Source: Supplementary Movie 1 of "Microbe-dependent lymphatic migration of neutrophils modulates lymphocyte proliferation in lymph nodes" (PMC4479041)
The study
The authors inject killed, labelled S. aureus particles into mouse ear skin, or scratch the skin with a sterile needle, and follow the neutrophils recruited there using photoconversion, flow cytometry and two-photon imaging in live mice.

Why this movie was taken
It is a direct look at neutrophils and lymphatic vessels in inflamed skin. It shows the ear of a living, anaesthetised Lysozyme M GFP reporter mouse, imaged by two-photon microscopy 4 hours after S. aureus injection. Green is Lysozyme M GFP, used to mark neutrophils. White is anti-LYVE-1 antibody injected into the ear, marking lymphatic vessels. A red line is a software-drawn track of a cell's path. Single panel: a projection of a 3D volume of 120 x 116 x 22 µm, drawn in a box frame with tick marks 10 µm apart. The clock (days:hours:min:seconds) runs from 0 to about 19.5 min over 40 frames, about 30 s apart.

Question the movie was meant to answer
Where are the green cells relative to the white vessels, and how, if at all, do they move over time?

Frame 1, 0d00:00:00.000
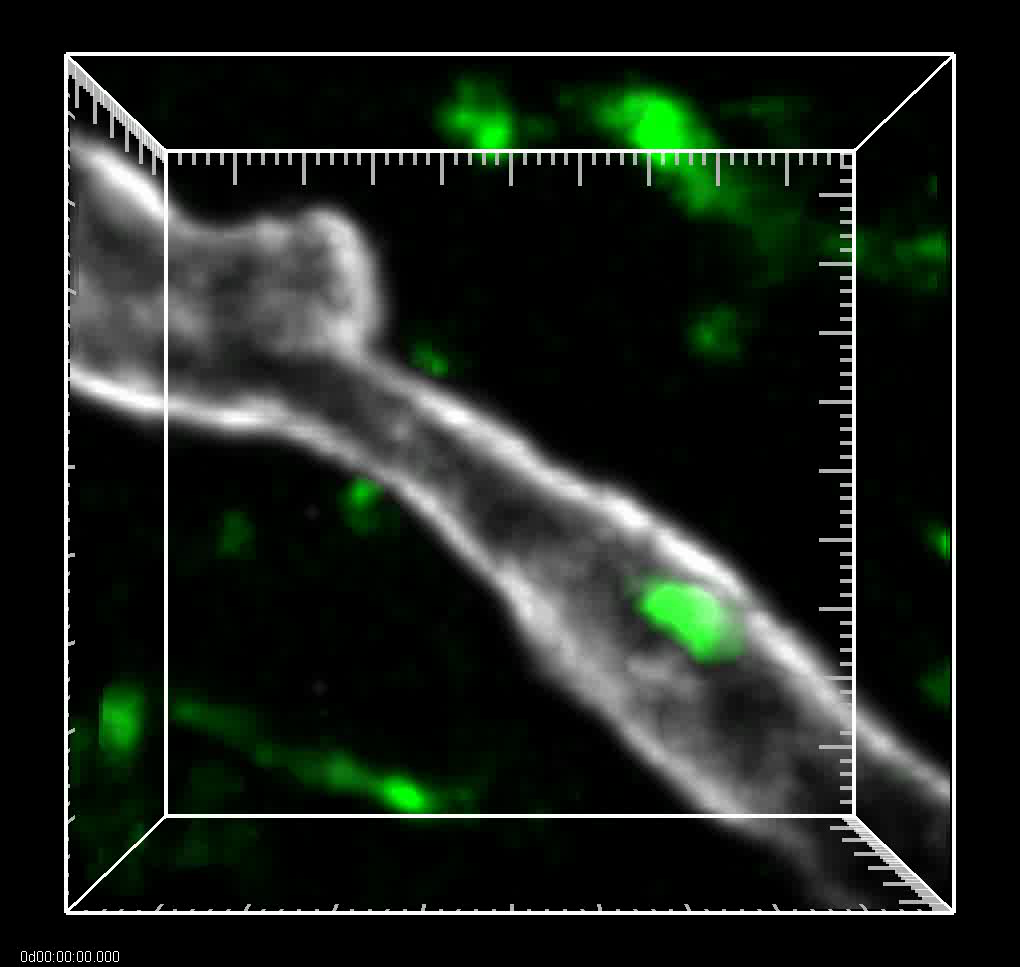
The system is a lymphatic vessel running through inflamed ear dermis, with innate immune cells in and around it. Lymphatic endothelial cells carry LYVE-1 and form a thin-walled tube, which appears as two bright edges flanking a dimmer interior. The tube narrows to a neck, and a blunt bulge beside it may be a short blind-ended branch. Initial lymphatics normally take up fluid and cells through flap-like endothelial junctions and drain toward the lymph node. Dendritic cells and T cells are well-known users of this route; neutrophils, which leave blood within hours of bacterial challenge, were long assumed mostly to die in the tissue. The movie tests whether they also use lymphatics and whether they crawl or drift with lymph.

At 4 hours after S. aureus, LysM-GFP cells are scattered through the dermis. One bright, compact cell, roughly 10–15 µm long and so of plausible neutrophil size, lies within the vessel's outline near one wall. It is probably in the lumen, though in this projection it could lie over or under the tube. Dimmer, elongated GFP signal elsewhere may include macrophages or monocytes, which also express lysozyme M. A single frame cannot show movement, entry route or direction.

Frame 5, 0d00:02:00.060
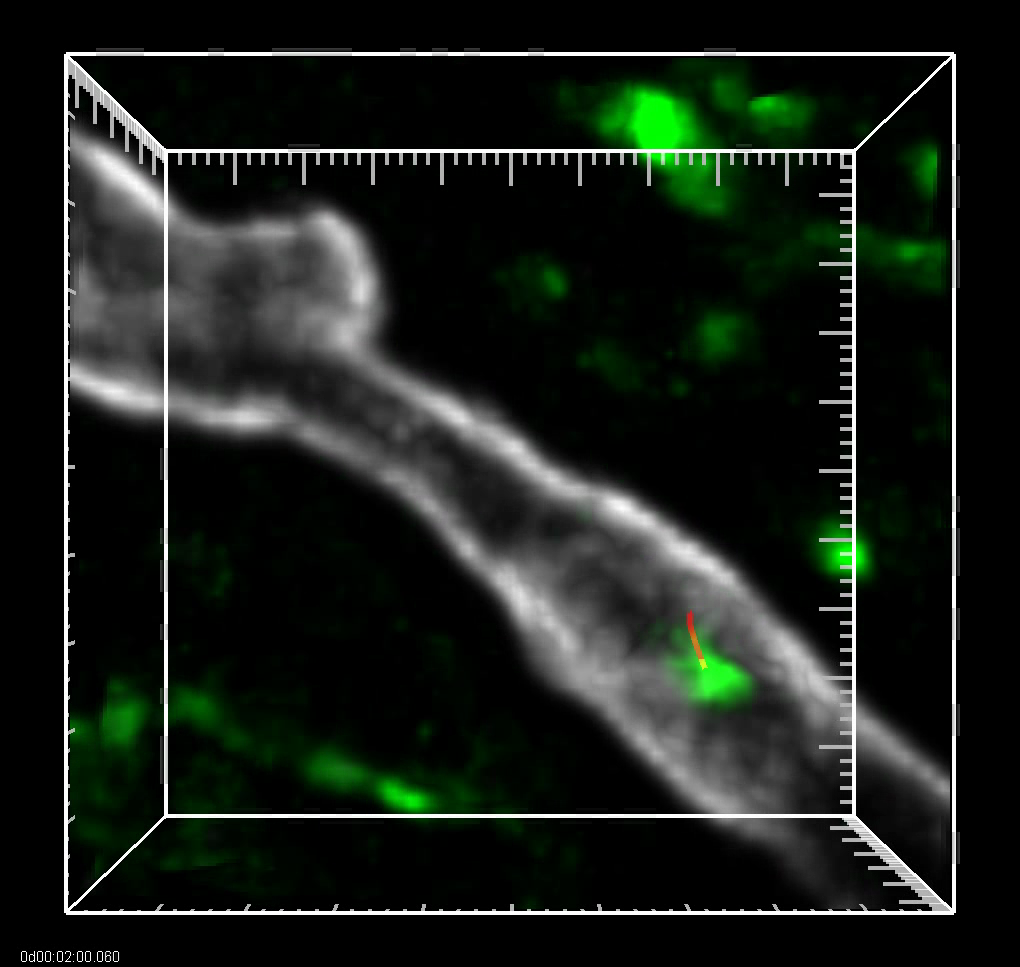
The GFP-bright cell in the vessel is probably crawling along the lymphatic endothelium. It moves about 8–9 µm in two minutes, away from the narrow neck and from the near wall, while staying inside the LYVE-1 outline. It rounds up and barely shifts at first, then speeds up and becomes wedge-shaped, with a broad, bright leading side and a dim, narrow rear. That polarised shape suggests actin-driven protrusion at the front and myosin contraction behind, although neither is labelled. A cell carried freely by lymph would more likely keep its shape, but slow flow could still assist this one. The vessel itself stays in place, so tissue drift does not explain the displacement.

Outside, one GFP cell travels through the dermis at roughly twice this speed and others come and go from the volume, as expected of recruited neutrophils. The elongated cell beyond the opposite wall stays put, which fits a resident macrophage. No cell is seen crossing the vessel wall.

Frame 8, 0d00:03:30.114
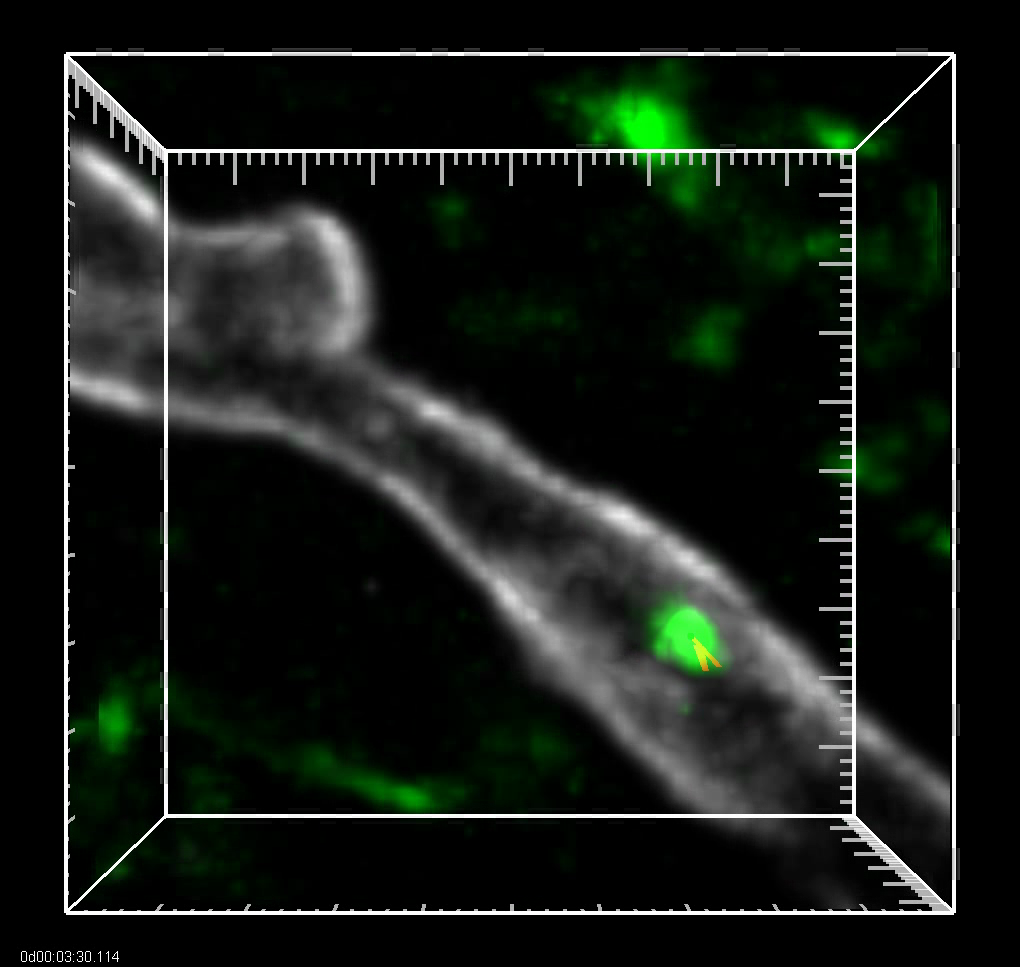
The GFP-bright cell in the lymphatic is now shuttling back and forth rather than making headway. It backs up about 4 µm toward the neck, advances again by as much, then backs up about 7 µm, ending rounded about 3 µm from where it began.

Reversals within 30 seconds, inside the LYVE-1 outline, argue against steady one-way lymph flow carrying the cell. Its shape changes with them: two lobes on the first retreat, flattened on the advance, compact on the second retreat. This probably reflects a cell extending and retracting protrusions without a settled front, as weakly guided neutrophils do elsewhere. To-and-fro lymph movement against a loosely attached cell is another possibility. The vessel shifts only a micron or so, too little to account for this, though depth jitter could exaggerate the shape changes.

Outside, the bright cell beside the near wall leaves its position within 30 seconds, while the elongated cell beyond the opposite wall remains. No wall crossing is visible.

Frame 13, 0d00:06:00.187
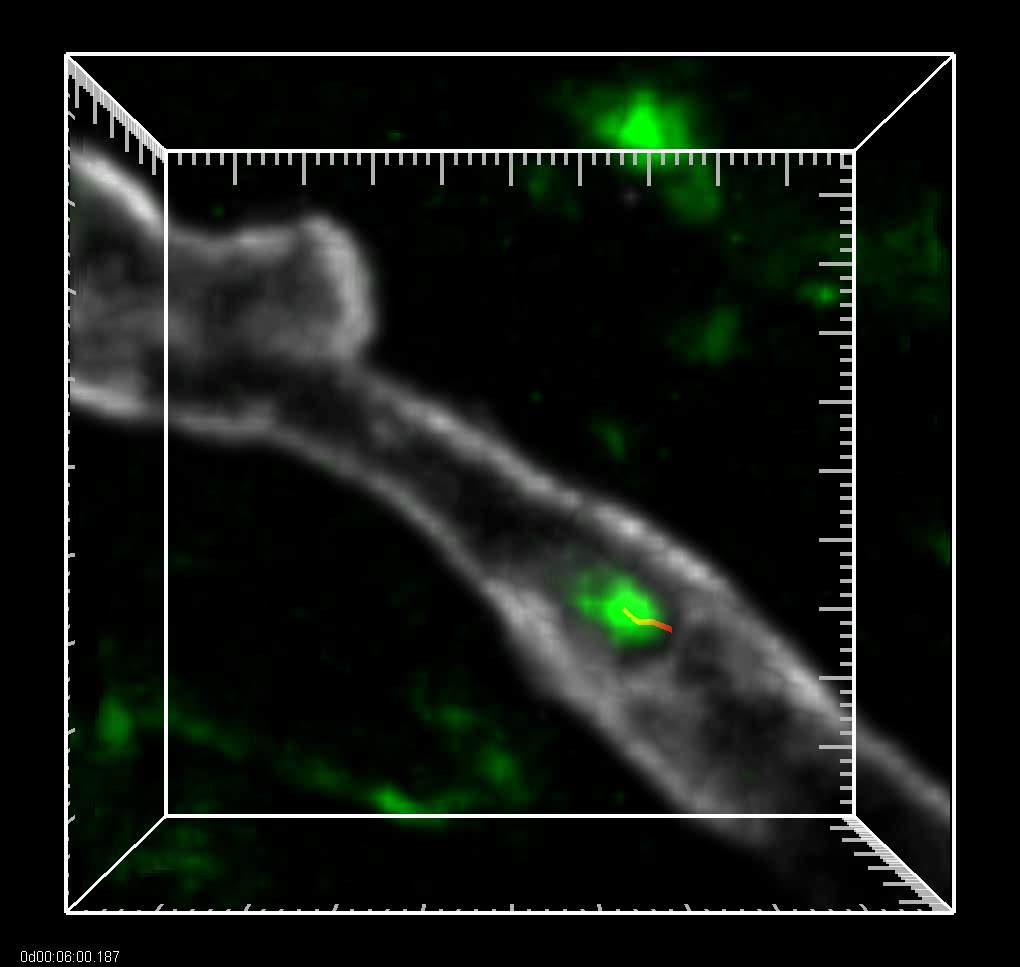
The GFP-bright cell in the lymphatic has stopped shuttling and now works its way toward the neck, covering about 9–10 µm in two and a half minutes with no clear reversal. Its progress is uneven, quicker at first and slower while its shape changes.

As it advances, it spreads across the vessel into two lobes, one toward each wall, almost separate by 5:00–5:30. They rejoin by 6:00 as one bright body with a dim, ragged extension toward the neck. This probably reflects two competing protrusions resolving into one front, as happens in neutrophils elsewhere, perhaps around an unlabelled obstacle. Two touching cells are possible, but the lobes' common origin and reunion favour one.

Such remodelling fits active crawling better than passive drift, though slow flow toward the neck cannot be excluded. The vessel barely shifts. Outside, a bright cell appears briefly at the volume's edge, while the large bright cell and the elongated one stay put.

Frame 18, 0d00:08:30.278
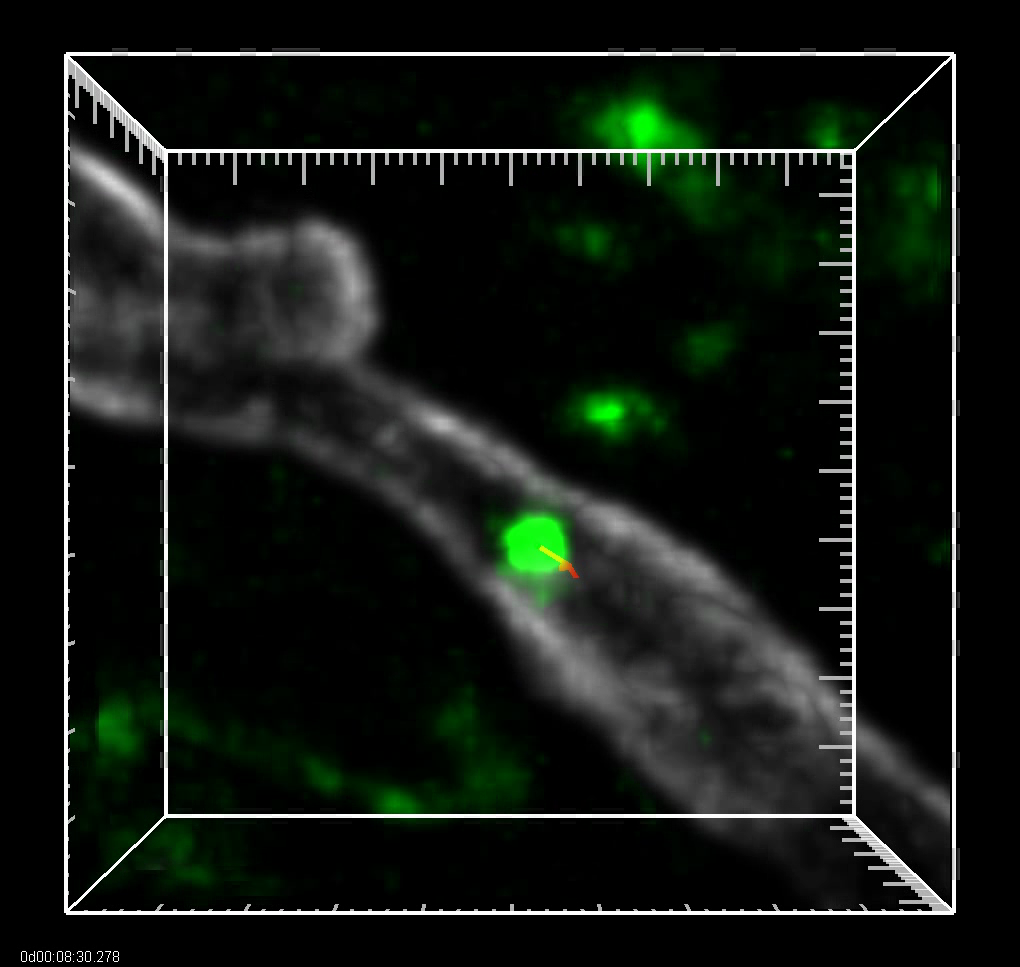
The GFP-bright cell in the lymphatic keeps heading toward the neck, gaining roughly 15 µm net, but in steps rather than a steady glide. It jumps about 10 µm in the first 30 seconds, lingers for about 90 seconds where the vessel tapers, slips back slightly, then advances about 7 µm. Before that last step, dim GFP extends toward the neck; the bright, rounded body then occupies that space, trailing a faint tail toward one wall. This probably reflects a protrusion gaining grip before the rear is pulled in, and strengthens the case for crawling. Pulsed lymph flow could still contribute, and the late brightening may partly reflect depth or rounding.

Outside, another GFP cell approaches the vessel at roughly 14 µm/min, a plausible speed for a neutrophil in inflamed dermis. It remains about 10 µm or more from the wall, so its approach does not yet show lymphatic attraction or entry.

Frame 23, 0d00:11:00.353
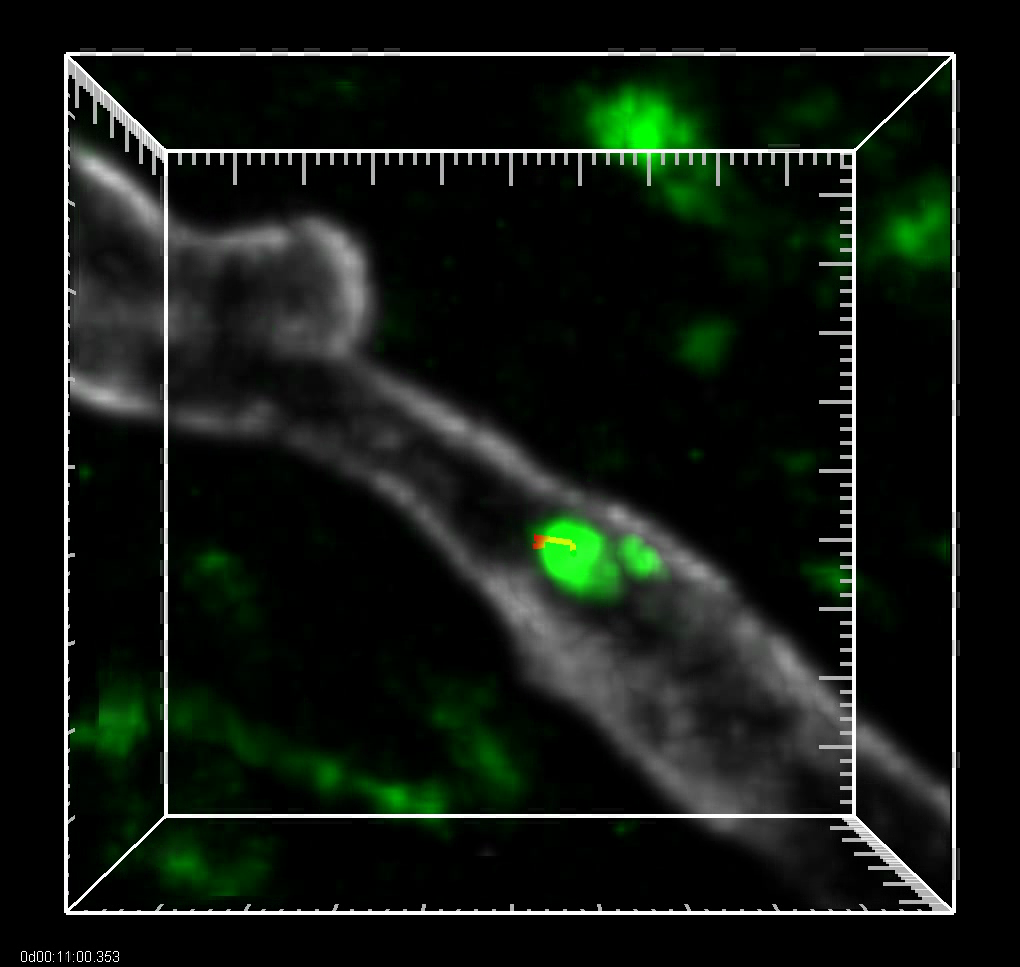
A second LysM-GFP cell may be entering the lymphatic while the first loses its progress toward the neck. The approaching cell dims and lingers outside for about a minute, then closes on the wall. By 10:30 only faint GFP remains at that wall, and by 11:00 a small bright body lies just inside the LYVE-1 outline, with nothing clear left outside. The steps of roughly 7–8 µm per 30 seconds fit one path and its earlier speed. Lymphatic endothelium has gaps between its flap-like junctions, so a neutrophil could squeeze through part by part, which might explain the small size. However, the passage would take about a minute or less, whereas neutrophils in inflamed muscle needed about 4.5 minutes to cross lymphatic endothelium (PMC5347029). It could instead be passing over or under the vessel, or the spot could be a piece or protrusion of the first cell.

The first cell holds almost still for about 90 seconds, stretching briefly along the vessel, then from 10:00 backs about 7 µm away from the neck with a dim extension on that side. Renewed reversal again favours crawling over steady lymph transport, and shows its direction is not fixed.

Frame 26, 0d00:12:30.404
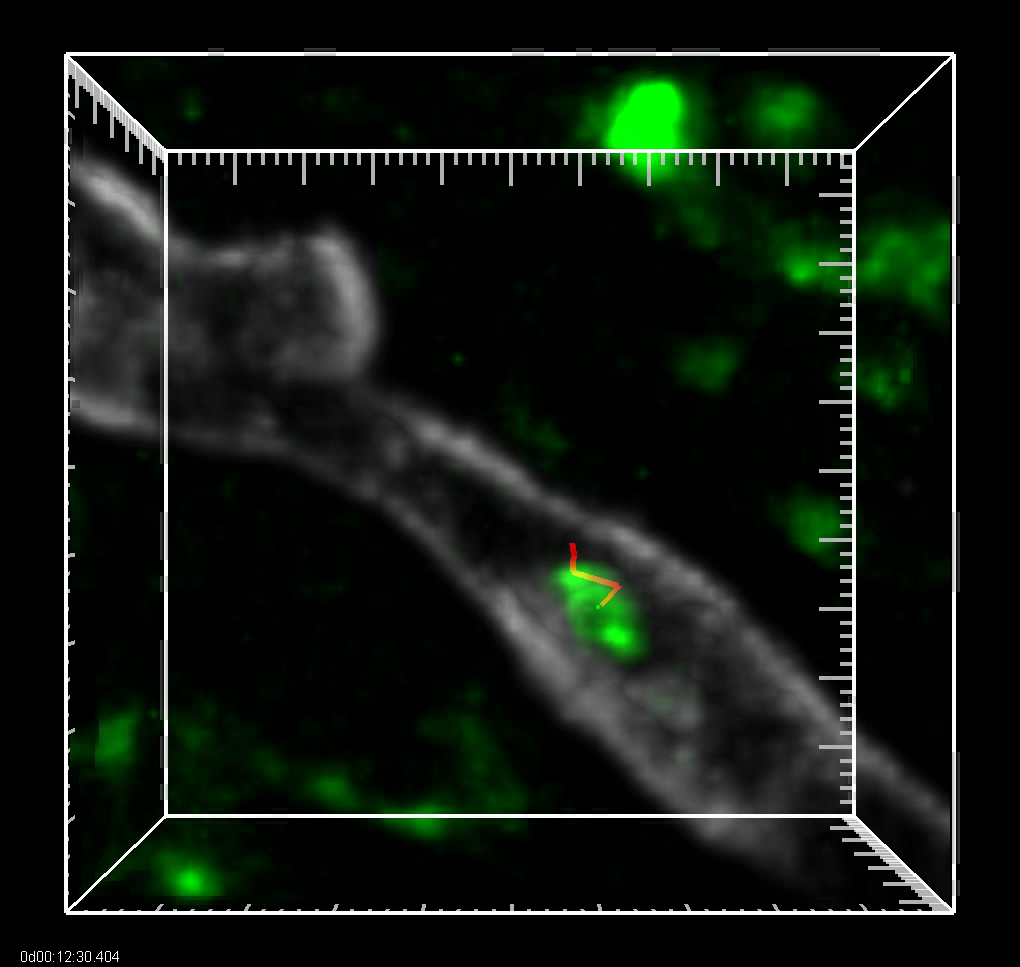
The GFP-bright cell in the lymphatic moves away from the neck, extending first and then pulling its body after it, before slipping partly back. By 11:30 it is drawn out along the vessel, with one lobe left behind, another near where the small separate body had been, and a dim wisp beyond. By 12:00 it has gathered into one compact mass around the forward lobe, about 9 µm farther from the neck than at 11:00. This probably means a protrusion took hold and the rear contracted to follow, another sign of crawling.

The small body's absorption weakens my earlier suggestion that a second cell was entering: it was more likely part of the first cell, joined by a bridge too dim to see. Two overlapping cells remain possible, but the final mass is about one cell in size.

By 12:30 the cell has lengthened and dimmed, with its brightest end away from the neck, yet its centre has gone back about 3 µm toward the neck. It also appears to move toward the opposite wall, but the vessel itself shifts that way by 2–3 µm in the same 30 seconds, so more than half of this is tissue movement.

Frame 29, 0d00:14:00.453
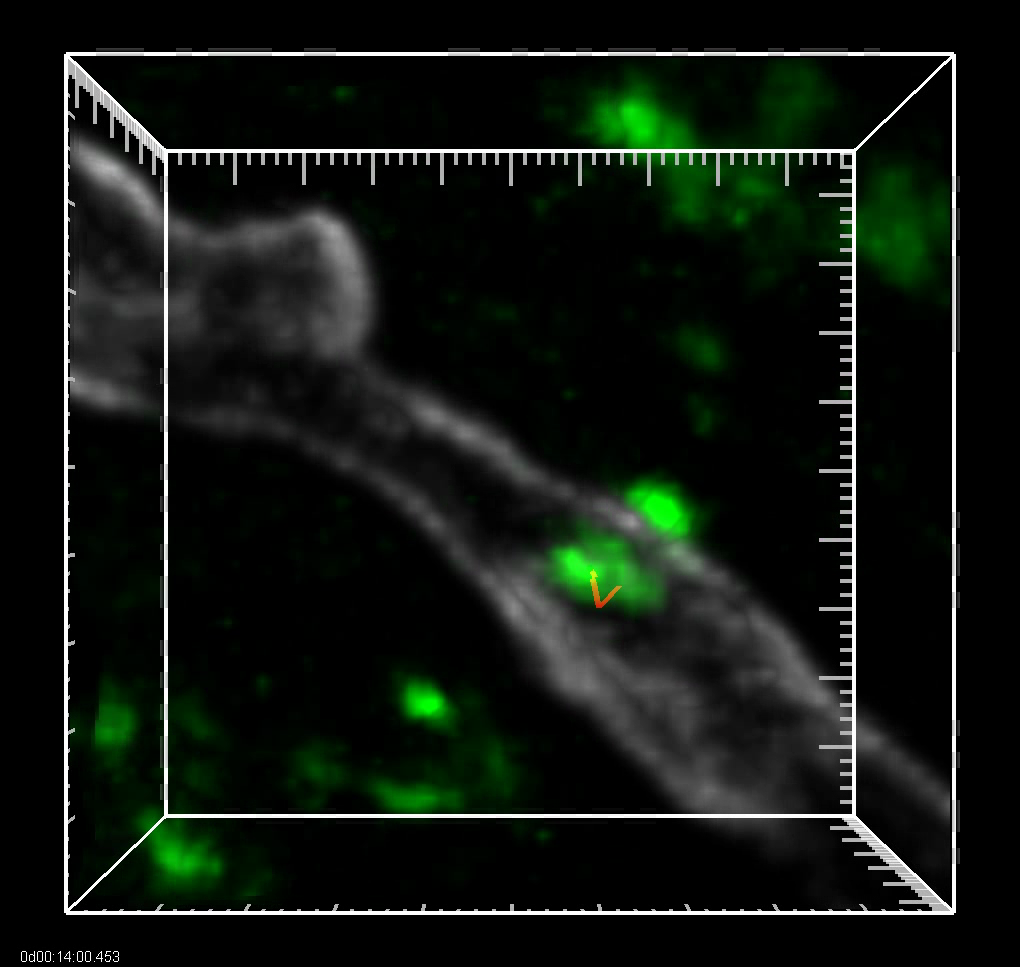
A second LysM-GFP cell has now come right up to the lymphatic, while the cell inside changes shape without making headway. The newcomer crosses about 20 µm of dermis in 90 seconds, roughly 15 µm/min. It is dim and irregular on the way, then compact and bright against the outer face of the near wall at 14:00. It may be following a chemokine released by lymphatic endothelium, or simply have met the vessel while wandering. It overlaps the LYVE-1 edge, but contact in this projection is not proof of entry.

The GFP cell in the vessel stops moving away from the neck. It broadens toward the near wall, rounds up, then spreads again with its brightest end toward the neck. Its centre shifts only 4–5 µm, about half of it explained by tissue drift, so it is probably remodelling protrusions without a settled front.

Beyond the opposite wall, another GFP cell appears and moves away from the vessel, so recruited cells are not uniformly drawn to it.

